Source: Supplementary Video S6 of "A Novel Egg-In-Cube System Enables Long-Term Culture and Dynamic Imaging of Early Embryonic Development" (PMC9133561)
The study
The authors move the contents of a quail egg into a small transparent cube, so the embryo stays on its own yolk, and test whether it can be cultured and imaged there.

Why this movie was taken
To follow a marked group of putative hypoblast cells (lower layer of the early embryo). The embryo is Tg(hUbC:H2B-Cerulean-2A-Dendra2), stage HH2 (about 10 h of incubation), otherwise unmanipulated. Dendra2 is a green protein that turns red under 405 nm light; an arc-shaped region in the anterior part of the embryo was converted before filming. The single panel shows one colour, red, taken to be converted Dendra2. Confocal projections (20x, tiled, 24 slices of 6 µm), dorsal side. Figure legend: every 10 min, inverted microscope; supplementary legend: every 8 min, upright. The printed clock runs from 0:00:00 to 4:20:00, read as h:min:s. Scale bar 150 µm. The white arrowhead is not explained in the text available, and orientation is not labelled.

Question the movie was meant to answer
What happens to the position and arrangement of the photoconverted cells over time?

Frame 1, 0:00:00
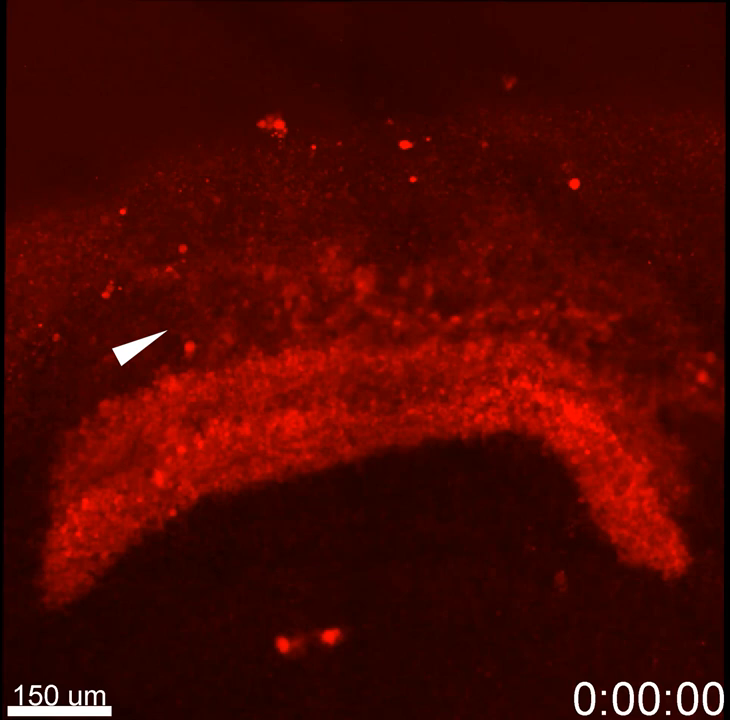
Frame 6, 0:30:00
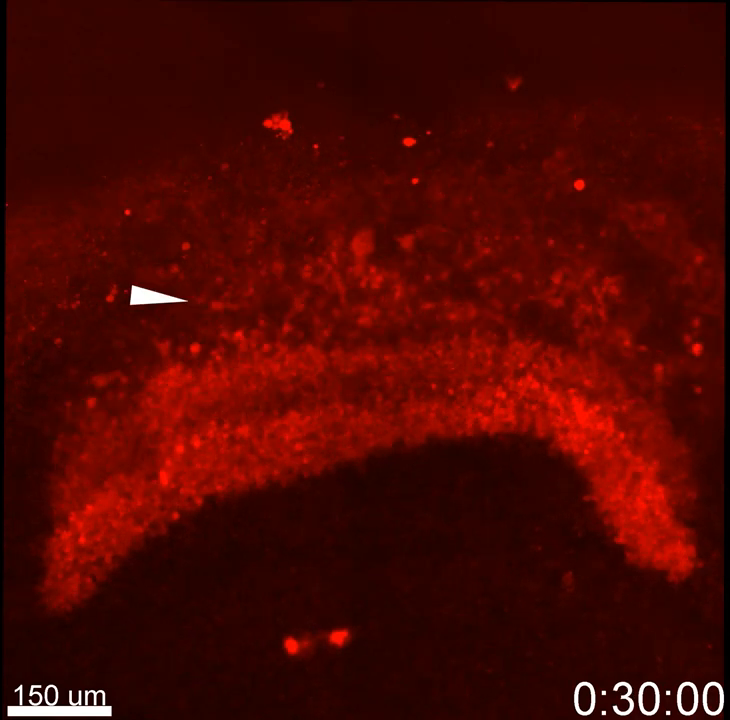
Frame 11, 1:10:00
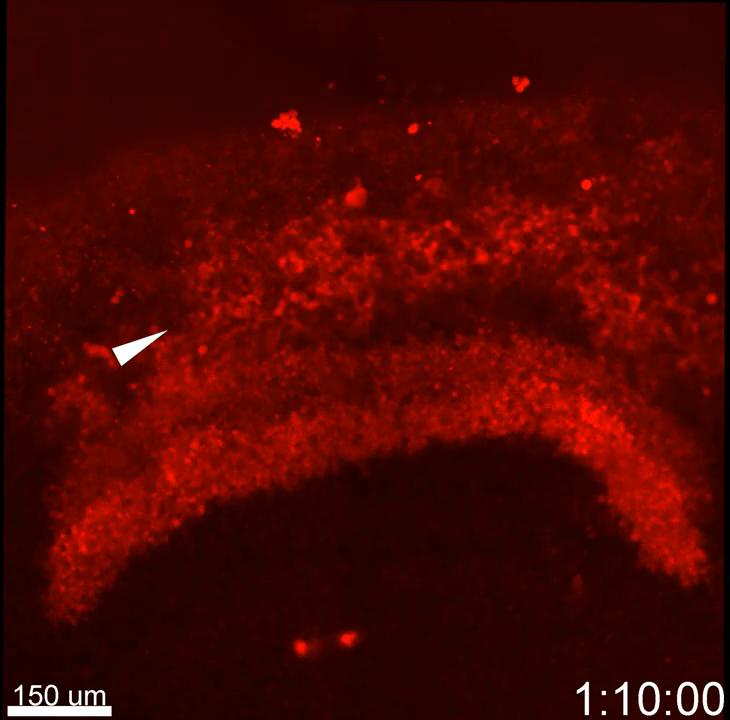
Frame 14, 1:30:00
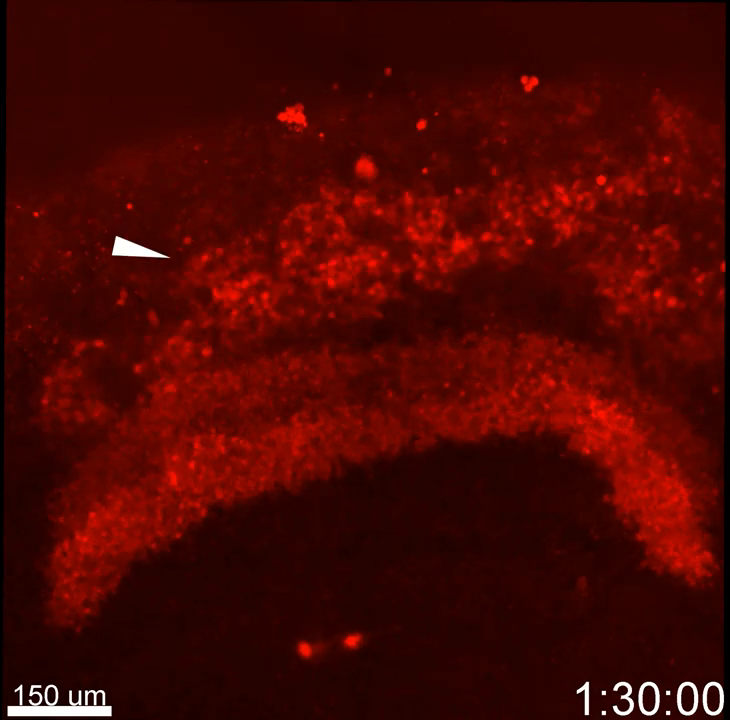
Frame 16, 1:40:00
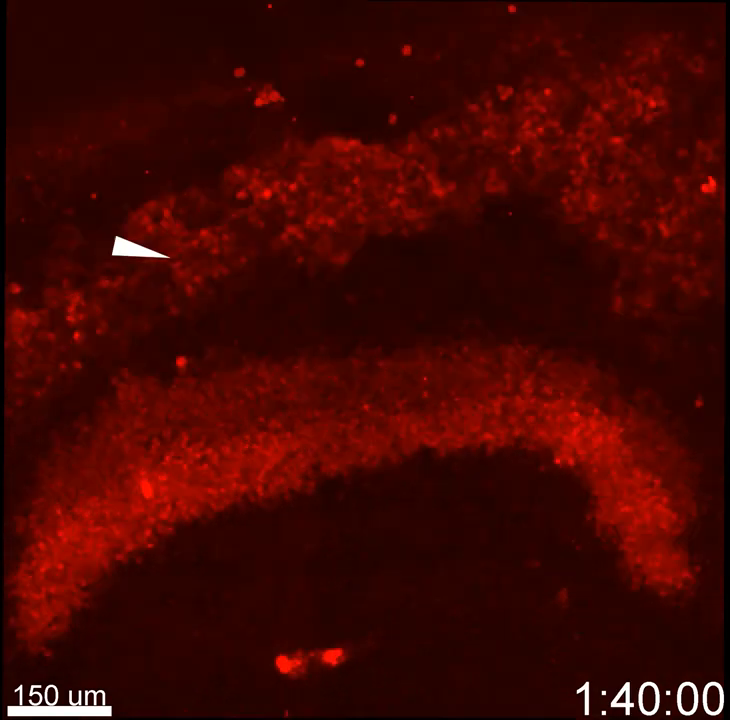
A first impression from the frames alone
The sheet's notch looks like a displaced copy of the arc's own bend, so the lower layer keeps the conversion shape. Seen: the arc has a long, gently sloping left flank, a corner right of its middle and a steeper right flank. From about 1:40 to 3:30 the rear edge of the sheet shows the same three parts in the same order, with roughly similar slopes. It lies several hundred micrometres farther out, with only a modest sideways offset. The notes treat the notch as a feature that appears and advances. Inference: both layers were converted through the same outline, and the lower layer then slid off the upper one almost as a rigid piece with little shear. The two outlines would then give a built-in displacement and strain map that needs no cell tracking. The slower or faster patches late in the movie are small departures from it.

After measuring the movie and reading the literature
Moving lower-layer sheet roughly keeps its laser-marked outline
In one early quail embryo, a laser-marked lower layer of cells slid about 0.4 to 0.5 mm forward while its trailing edge kept roughly the bend of the marked outline, tilted and somewhat stretched, so the notch in that edge is probably left over from the marking and not newly formed.

Three things could not be tested and limit everything below. There are no sections showing the lower layer beneath the marked outline, the start of the separation was not filmed, and there is only one embryo.

The cells are putative hypoblast, the lower layer of an HH2 quail embryo, converted from green to red through one hand-drawn bent outline. A dense arc stays put and a speckled sheet moves anteriorly. The claim is that the sheet's notched trailing edge is a displaced copy of the arc's bend, with almost no shear.

The resemblance is real but coarse. Merely translated, the arc's rear edge fits the sheet's to 16-25 µm and beats its mirror image and a parabola in 15 of 15 frames. The arc itself matches the 405 nm region of Fig 6A, where red was confined just after conversion. Yet a free two-line bend fits more tightly in 12 of 15 frames, the region's front edge with scaling fits slightly better in 6 of 6, and once affine stretch is allowed the mirror and parabola fit nearly as well. Handedness, position and slope of the bend are remembered; detail is not.

The notch is carried, at least while we can watch. It is there when the edge first clears the arc. Moving the 1:50 edge with velocities measured from the sheet's texture predicts the 3:50 edge to 14 µm and puts the notch within about 10 px of where it is seen.

"Almost rigid" fails. Uniform motion misses by 26.9 px over the same interval. The right side moves at 1.38 and the left at 0.76 µm/min, with mild fanning, amounting to gradients of 0.04-0.075 per hour. This is a cohesive, gently deforming sheet.

Timing needs care. In frame 1 the sheet is already well ahead, and at 1:30-1:40 it jumps about 100 µm relative to the arc, some 90 minutes of measured motion while the clock advances ten. The supplement says imaging was halted and readjusted. Deformation in those unseen periods is unknown.

The main rival is anatomy. The outline was drawn on the presumed hypoblast front, and ApoA1 stain ends close to the red rear edge. The carried-notch result fits that rival equally well, and the fixed specimen has lost the notch, so it cannot decide.

The paper plots both outlines and calls the cells a collective sheet but never compares shapes. Displacement of hypoblast to the germinal crescent is known, and its epithelial nature makes cohesion expected. What remains is a modest measurement and a plausible origin for the notch.

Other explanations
1. Anatomical trailing edge that the hand-drawn ROI happened to follow (about 22%). For: ROI drawn on the putative hypoblast front, Cerulean bright at its corner; ApoA1 ends near the red rear edge with little stain behind, and DAPI shows an edge there too. Against: all red was inside the ROI just after conversion; the fixed rear edge lacks the live notch and misfits the pasted dashed outline, so it cannot decide. The advection result is equally compatible with this rival.
2. Notch formed by differential advance (about 6%). For: faster right side; notch sharper than the arc corner; uniform motion fails. Against: slopes present when the edge first clears the arc, and advection carries the existing notch to its observed place. Not excluded before frame 1 or across the splice.
3. Chance resemblance of two bent curves (about 7%). For: two-line bend, front edge and affine mirror fit about as well. Against: matching handedness and slopes without any deformation, 15 of 15 frames.
4. Splice or refocus artefact. Not the shape (it holds within one recording). It does affect timing: about 100 µm extra sheet-arc displacement in a nominal 10 min, about 90 min at the measured speed (inference).

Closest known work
Nearest opened: PMC1852305 (passages): transfected chick hypoblast is displaced posterior-to-anterior into the germinal crescent. Same displacement; no outline memory, speed field or strain. Left as new: that one marked edge keeps its bend, and the measured velocity gradients.
PMC9133561 (source, opened): same movie, collective sheet; no shape comparison.
PMC7511600 (passages): review; posterior hypoblast forms an epithelial monolayer and is displaced by endoblast. Makes cohesive motion expected.
PMC3394114 (passages): review; hypoblast origin only in the passages read.
PMC3303793 (abstract only, not opened): Cerulean/Dendra2 photoconversion tracking in zebrafish; marking principle only.
No open paper using paired outlines as an interlayer map in avian hypoblast was found in 8 title/abstract searches; absence there is weak evidence.

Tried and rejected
'Almost rigid': rejected by uniform-motion advection (26.9 px v 9.4 px). Full strain map from outlines: rejected, affine fits nearly equal for mirror and parabola. Rear-edge traces before about 1:20 jump to debris or front edge; profiles used instead. Arc self-control across the splice is inflated (about 21 px) by left-end and debris mis-traces; only the within-recording control is used. First-epoch tracking mixes sheet and static background (gradients up to -0.157 per h), so that epoch is not relied on, though it may hide larger strain. Fixed ApoA1 specimen: non-decisive. The dim outer band of the arc (y about 345-385) is static and unexplained by a single ROI; a second exposure or layer offset would weaken the single-outline premise.

